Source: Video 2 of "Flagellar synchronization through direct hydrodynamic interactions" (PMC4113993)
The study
The authors isolate somatic cells from colonies of the green alga Volvox carteri, hold two of them on glass micropipettes at a chosen distance and orientation, and film them at high speed to test whether and how beating flagella influence each other. Each somatic cell has two flagella that beat together and are treated as one "flagellum".

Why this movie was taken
It is a control on cell-body motion. In each pair one cell has a flagellum and the other, the "dummy cell", has none. Bright field, no fluorescent marker. Four panels: A and B (red frames) are one pair, C and D (green frames) another. The cells are close together in A and C; in D the dummy is far away at the right edge, and in B only the flagellated cell is in view. The tapering outlines are the pipettes. Recorded at 1000 frames per second, replayed at 25 (40 times slowed); many file frames are repeats. No clock or scale bar.

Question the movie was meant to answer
Do the held cell bodies move while the flagellum beats, in the flagellated cell and in its neighbour without one?

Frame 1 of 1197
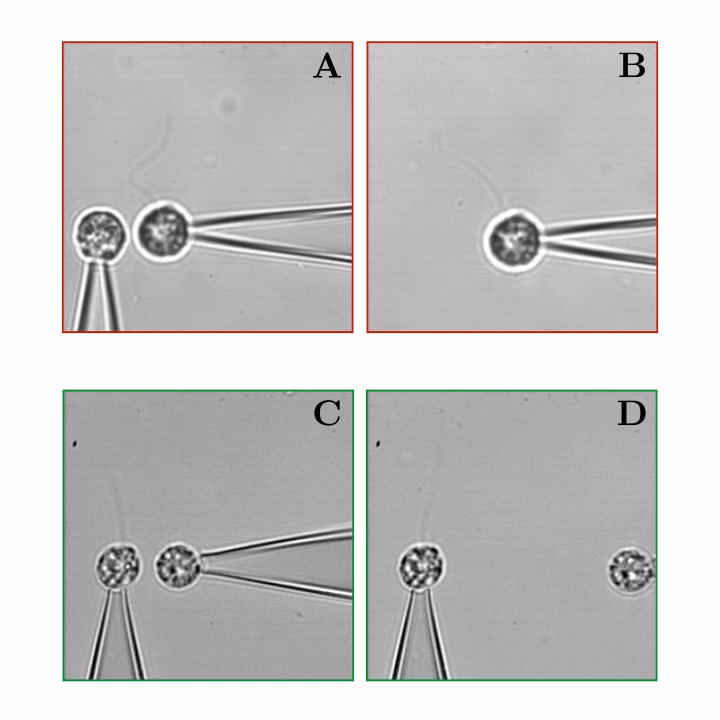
Each held body is a Volvox carteri somatic cell, the type that propels the colony. Its two flagella normally beat together, as dynein motors slide the microtubule doublets of each axoneme and the resistance to sliding turns this into travelling bends. A power stroke sweeps fluid one way and a more curled recovery stroke brings the flagellum back, in other work at roughly 30 beats per second. At this scale viscosity dominates, so each stroke drags fluid around a neighbour and also pushes back on its own cell body. The pipette must resist that load. If a body rocked, movement of the body could contribute to any influence between cells; the dummy, with no flagellum, shows whether a neighbour's flow alone shakes a held cell.

The flagellated cells are the right-hand one in A, the one in B, and the left-hand ones in C and D. In A the flagellum bends sharply near its base, toward the dummy, then turns outward, a shape that suggests a recovery stroke. In B it arcs away from the cell, while in C and D it is faint and nearly straight. These differing shapes probably catch different beat phases. All bodies are round and seated on their pipettes where visible, but one frame cannot show whether they move.

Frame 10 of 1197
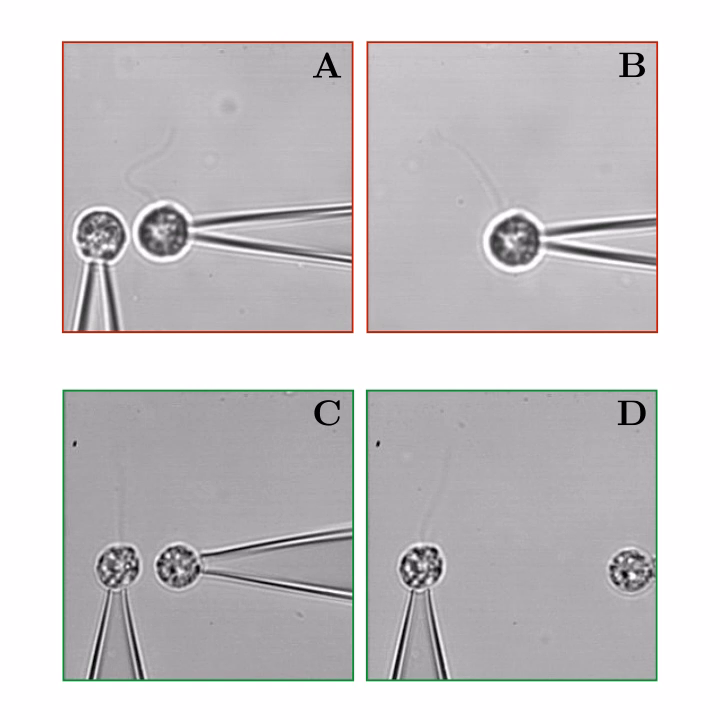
The flagella are part-way through their strokes, and dynein-driven sliding is reshaping each axoneme while the dummies stay where they were. In A the bend bulges further toward the dummy and the distal part draws in toward its own cell. Folding of this kind fits the recovery stroke suggested earlier. In B the arc straightens slightly.

In C and D the flagellum stays long and only gently curved as it swings toward the dummy's side, to upright in C and further over in D. Sweeping nearly extended looks more like a power stroke, though the faint outline leaves that uncertain.

The change follows a run of repeated images, so it spans at most two or three milliseconds, less than about a tenth of a beat. Even so, the beating cells in B and C shift sideways across their pipette axis by about 0.5% of a cell diameter, C's away from the side its flagellum sweeps toward, as recoil would give. A and D barely move yet, and neither does a dummy. The pipettes hold firmly but perhaps not rigidly; a whole beat is needed to test this.

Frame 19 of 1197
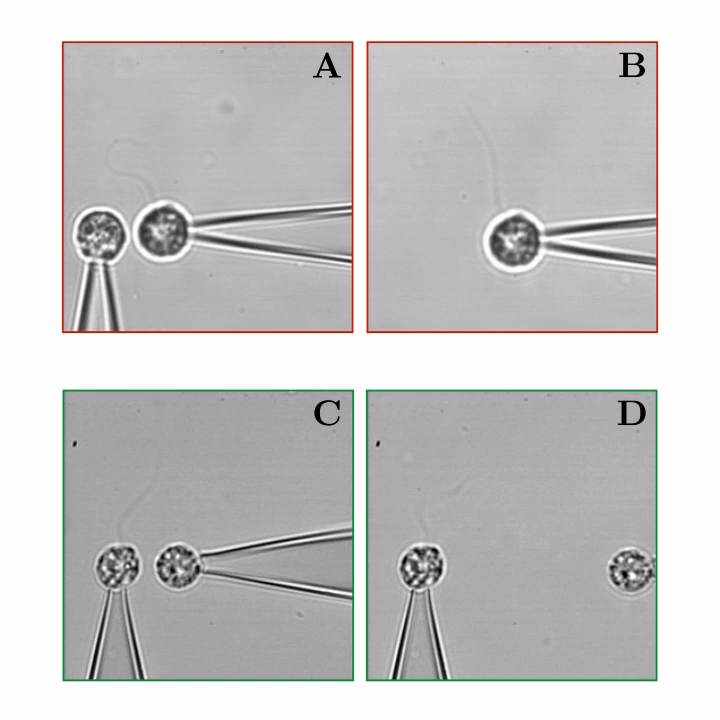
The flagella are now in different halves of the beat, and the beating bodies have begun to follow them slightly. In A the bend moves out from the base to mid-flagellum, carrying the hook over the dummy while the tip curls back. This base-to-tip travel supports a recovery stroke, with the zone of active dynein sliding probably shifting along the axoneme. In B the flagellum, still extended, swings upright toward the pipette side, opposite to A's recovery, as a power stroke should.

In C the flagellum sweeps out toward the dummy's side, late in its power stroke. In D it has gone further and now bends sharply near its base, probably starting recovery.

These shapes evolve over about seven or eight milliseconds, roughly a quarter of a beat at the usual rate. As D's flagellum turns from power stroke into recovery, its body swings back toward the dummy's side by a little over 1% of its diameter; the other beating cells move less than half as much. The dummies stay still, although the drag on an extended flagellum should be high. A complete cycle has yet to be seen.

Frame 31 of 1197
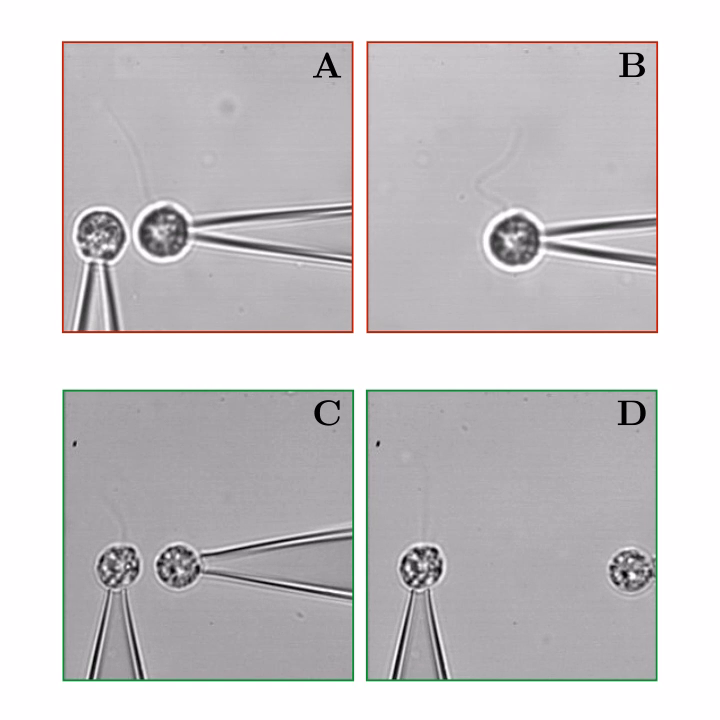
The beating cells pass through the switches between the two strokes, and their bodies swing across the pipette axis as they do. In A the curl unrolls outward over the dummy until the flagellum is nearly straight again, ending recovery; it then lifts slightly toward upright, probably starting a power stroke. In B the extended flagellum passes upright, then bends sharply near its base away from the pipette, so it has entered recovery. B now resembles A's first posture, and A resembles B's earlier extended one. The same cell thus uses similar shapes with and without the dummy in view, supporting the phase assignments.

C finishes its power stroke, folds into a hook and starts to unfold away from the dummy. D unfolds to upright, probably completing most of a beat since the start. Each switch probably reflects dynein activity shifting between opposite sides of the axonemes. The force on the cell should reverse with it, and the bodies show this: A and B, switching in opposite senses, move in opposite directions, each beating body by roughly 1.5% of its diameter. Each turns as it moves, so it pivots near the pipette mouth. The dummies do not follow.

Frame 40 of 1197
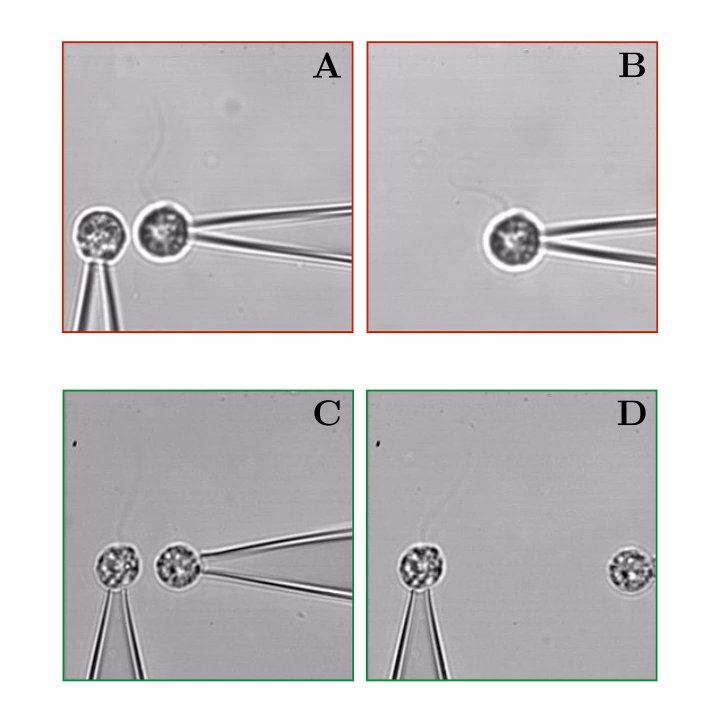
The beating cells have now gone through about one full cycle, and their bodies have rocked through a cycle with them. In A the extended flagellum swings from over the dummy to upright, completing most of a power stroke, and a new bend toward the dummy forms at its base. This nearly restores its first posture, so dynein sliding is probably already starting recovery near the base while the distal part is still finishing the stroke. An out-of-focus particle beyond the tip drifts slightly toward the pipette side, consistent with the stroke pushing fluid that way.

In B the recovery bend travels outward and tightens into a hook, then the tip begins to unroll, leaving the flagellum reaching away from the pipette toward its next power stroke. C and D sweep extended past upright toward the dummy's side, repeating their opening strokes.

During A's power stroke its body is turned the opposite way to the sweeping flagellum, and it had been displaced the other way during recovery. That is the recoil expected from a flagellum pushing on fluid, and it totals about 2% of the diameter over the beat. The close dummies show no comparable movement.

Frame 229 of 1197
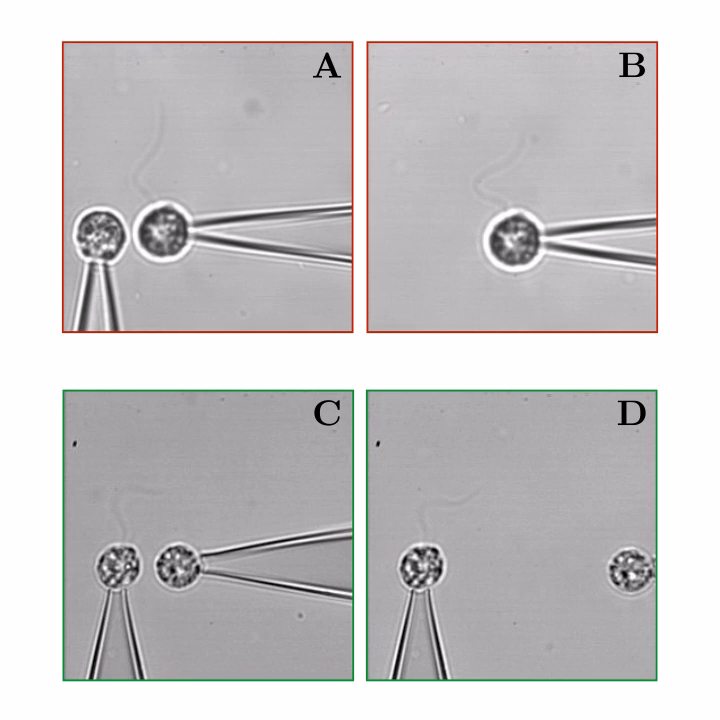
The beating cells have each run several more cycles, and with every one their bodies rock by about 2% of a cell diameter and return, leaving no lasting displacement. In A and B the flagella return together to the same recovery bend after one beat, so the red pair's cell keeps about the same period with or without the dummy nearby. In C and D the cell gets through its cycle sooner, now folding into recovery. It beats roughly a third faster if all panels share one playback rate, probably an intrinsic difference between cells.

The beats also pump fluid. The out-of-focus particle in A has moved on toward the pipette side, and a small one near the tip in B slips back slightly during recovery, then advances further in the power stroke. This asymmetry gives net transport even where viscosity dominates.

The close dummies stay put despite that flow, moving at least twenty-five times less at the beat period than the cells that beat. The rocking is therefore recoil of each cell against its own flagellum, and flow-driven rocking of the neighbour's body is an unlikely route of influence.

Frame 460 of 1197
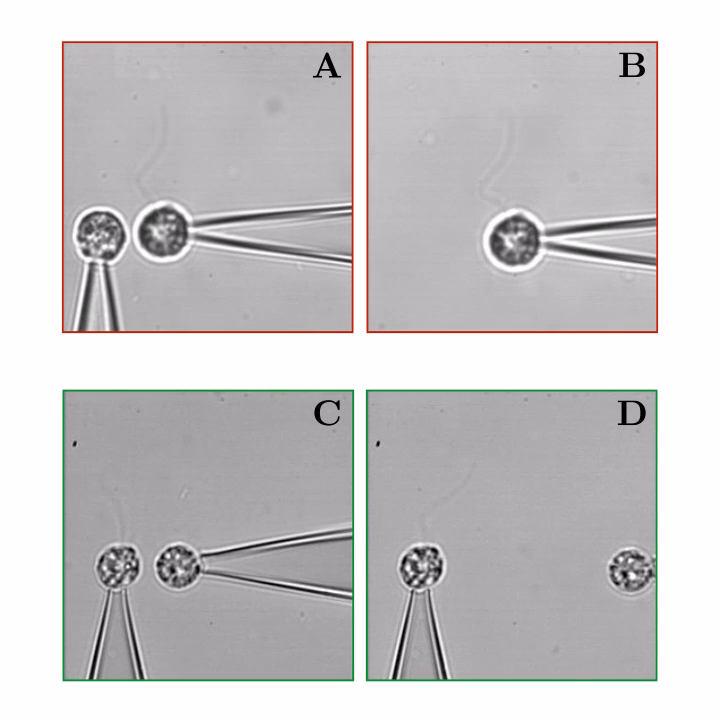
Over roughly six beats in the red pair and eight in the green, the flagella keep cycling and the beating bodies keep rocking with them, by about the same 2% of a diameter, without slipping from their seats. Close and distant dummies stay seated and show no such rhythm, which strengthens the earlier conclusion that neighbouring flow does not rock a held body detectably.

The red pair's two recordings are slightly out of step. In the latest beat, A is still uncurling over the dummy after B has straightened. B entered recovery about three milliseconds earlier, however, and the two recoveries last about equally long, so the lag is a phase offset rather than a sign that drag near the dummy slows A. C is finishing recovery, its tip uncurling away from the dummy, while D still leans toward the dummy's side, although both were entering recovery at the last comparison. This probably reflects small frequency differences between separate recordings.

The out-of-focus particle in A has drifted further toward the pipette side, so pumping continues.

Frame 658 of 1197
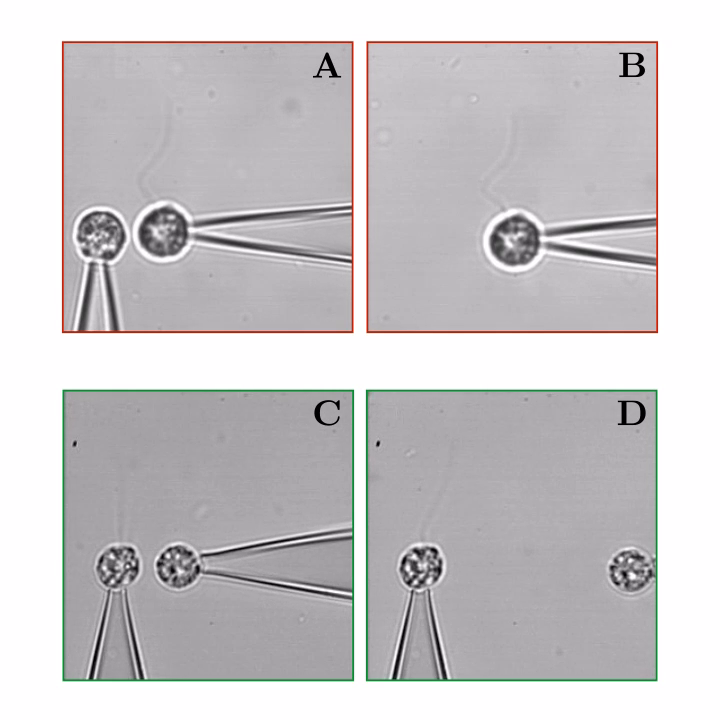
The beating cells keep running their cycles, about five more beats in the red pair and roughly seven in the green, rocking at each beat by about 2% of a diameter. No body, beating or dummy, has slipped from its seat, so the pipettes yield a little to each stroke but prevent slow slippage. The dummies still do not take up the rhythm.

In the red pair, A and B again enter recovery almost together, but A is still hooked over the dummy when B has nearly straightened. B entered recovery about two milliseconds earlier and its recovery is less than a millisecond shorter, within the ordinary variation between beats. A then comes upright and starts the next bend close behind B. Extra drag from the dummy's surface is possible, but this delay does not require it.

In the green pair, D now runs only slightly ahead of C, so their offset has changed again, as expected for separate recordings with unequal beat frequencies. Beside B's flagellum, a particle slips slightly back during recovery and advances further in the power stroke, so pumping persists.

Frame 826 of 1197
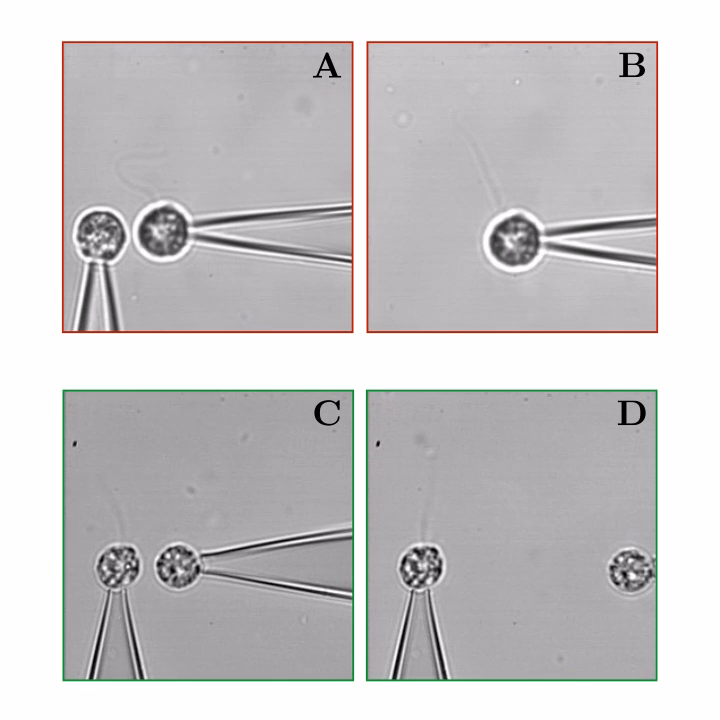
The beating cells run about four more beats in the red pair and nearly six in the green, their bodies rocking at every beat but always about the same resting place. Granules inside the beating cells swing through a degree or two with the body and return, so the whole cell pivots on its pipette. In both dummies the granules keep the same place and arrangement throughout, so the close neighbour's flow still causes no detectable rocking.

In the red pair B has gained on A. Both were entering recovery before, but A is now hooked over the dummy while B already lies extended away from its pipette. Over this stretch A's beats average about 33 milliseconds and B's about 31, with A's recovery also longer. B had not been the faster before, so this probably reflects wandering beat frequency in separate recordings; drag near the dummy could contribute but cannot be told apart here.

D's lead over C is nearly unchanged. In A, the out-of-focus particle has crept further toward the pipette side, so net pumping continues.

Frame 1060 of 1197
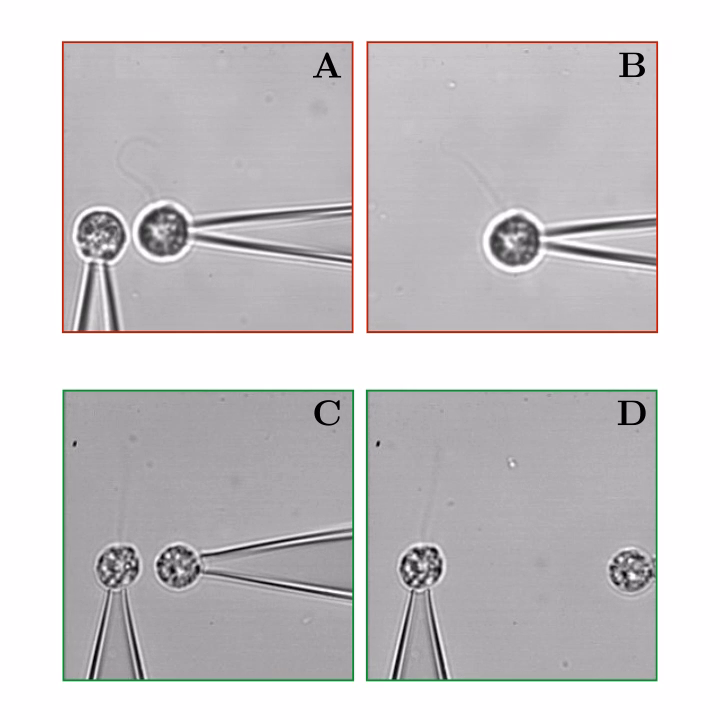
The beating cells complete about six more beats in the red pair and eight in the green, and each still rocks once per beat by about 2% of its diameter. In the latest beat the body is displaced one way while the hook forms and unrolls and the other way during the power stroke, so the recoil reverses with the stroke. Over roughly 27 and 36 beats in all, the close dummies do not join in. That makes flow-driven motion of the neighbour's body an unlikely route of influence at this resolution.

A returns almost to its earlier hook over the dummy, while B is nearly straight with its tip still uncurling, so B's lead has narrowed slightly overall. Yet within the latest beat B regains its recovery hook sooner than A. Such beat-to-beat variation, probably from fluctuating dynein activity, means this comparison cannot isolate drag from the dummy; over this stretch B's recovery is, if anything, the longer. D remains only slightly ahead of C.

A's out-of-focus particle has drifted further toward the pipette side, so the cell still pumps fluid that way.

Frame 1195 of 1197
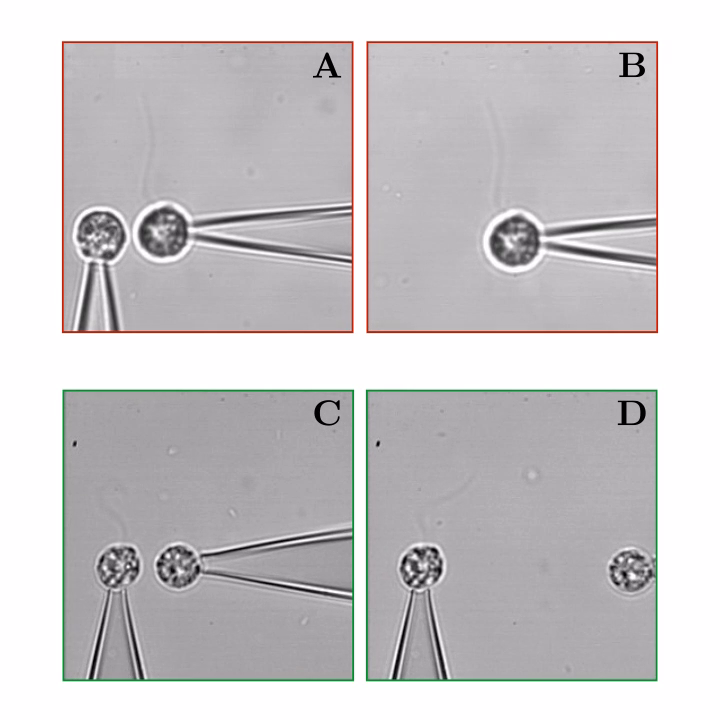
The beating cells add about three and a half cycles in the red pair, nearly five in C and just over four in D, and their bodies keep rocking by about 2% of a diameter through the latest full beat. The swing has neither grown nor faded, so the pipette hold has not loosened. Both dummies keep the same positions and granule patterns to the end, with no motion at the beat period comparable to that of the beating cells. Flow-driven motion of the neighbour's body therefore remains an unlikely route of influence at this resolution.

In the red pair, A now unrolls from its hook over the dummy slightly before B straightens, reversing the earlier order; both then sweep upright and begin a new basal bend. The earlier lag was therefore probably drifting phase between recordings, and the idea that dummy drag slows A's uncurling loses most of its support.

In the green pair, C has overtaken D: C is hooked in recovery as D starts its basal bend. A particle in D has moved toward the dummy's side, the power-stroke direction, consistent with net pumping.

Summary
Each beating Volvox carteri somatic cell turns dynein-driven sliding in its two axonemes into one repeating beat: an extended power stroke, then a recovery bend that starts at the base, travels outward as a hook and unrolls. Over one second (one file frame in six is a repeat), the red pair's cell completed about 30–31 beats and the green pair's about 40–42. These are roughly 31 and 41 beats per second, the first close to the 32 per second measured on whole colonies (PMC4528573). The first cycle ended near frame 40, and the same shapes recurred to frame 1195.

The phase of A against B wandered by a few tenths of a cycle, while C gained about one and a half cycles on D, as expected for separate recordings with variable beats. Particles slipped back in recovery and advanced further in each power stroke, so pumping was net. Every beating cell's body rocked on its pipette once per beat; the dummies did not, and no body slipped from its seat.

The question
Yes for the flagellated cells, no within detection for the dummies. In A, B, C and D alike, the beating cell's body swings across its pipette axis by about 2% of its diameter and turns by about 1.5–2°, once per beat from frame 7 to 1195. Granules and outline move together, so this is true motion. The body pivots near the pipette mouth, opposite to the flagellum's power-stroke sweep, and swings back during recovery: recoil from the cell's own flagellum.

The close dummies in A and C, and the distant one in D, move less than 0.1% of their diameter at the beat period, at least 25 times less. The little that remains near the close dummies is too small to separate from vibration or the neighbour's image. Slow drift is about half a percent or less. Flow from a neighbour therefore does not rock a held cell appreciably. The beating cell's own rocking is small but real, so its effect on its own flagellum is not excluded.

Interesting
1. Each body's swing reports the sideways load of its flagellum. Its direction fits recoil on a slightly yielding hold, and it is as large without a close dummy as with one. I am confident it is real, less so whether pipette tip or cell seat yields. Comparing it with a calculated flagellar force, and repeating after the beat stops, would test it. In Chlamydomonas, body rocking has been reported to restore synchrony between flagella (PMC8323821), so its small size here matters.

2. The green pair's cell beats about a third faster than the red pair's. A and B have the same mean recovery time, about 16 milliseconds, and periods of 32.0 and 32.5 milliseconds that do not differ beyond beat-to-beat variation. C's period is about 4% shorter than D's, so a close dummy does not measurably slow the beat. One recording of each cannot say why C is faster. Long recordings with the dummy moved in and out repeatedly would separate noise from any effect of the dummy.

3. Particles in A, B and D all advance in the power-stroke direction in steps locked to the beat, so one held cell pumps fluid past a motionless neighbour. I am fairly sure, although a steady background flow could add to it. Tracer velocimetry, with and without the dummy and after stopping the beat, would test it.

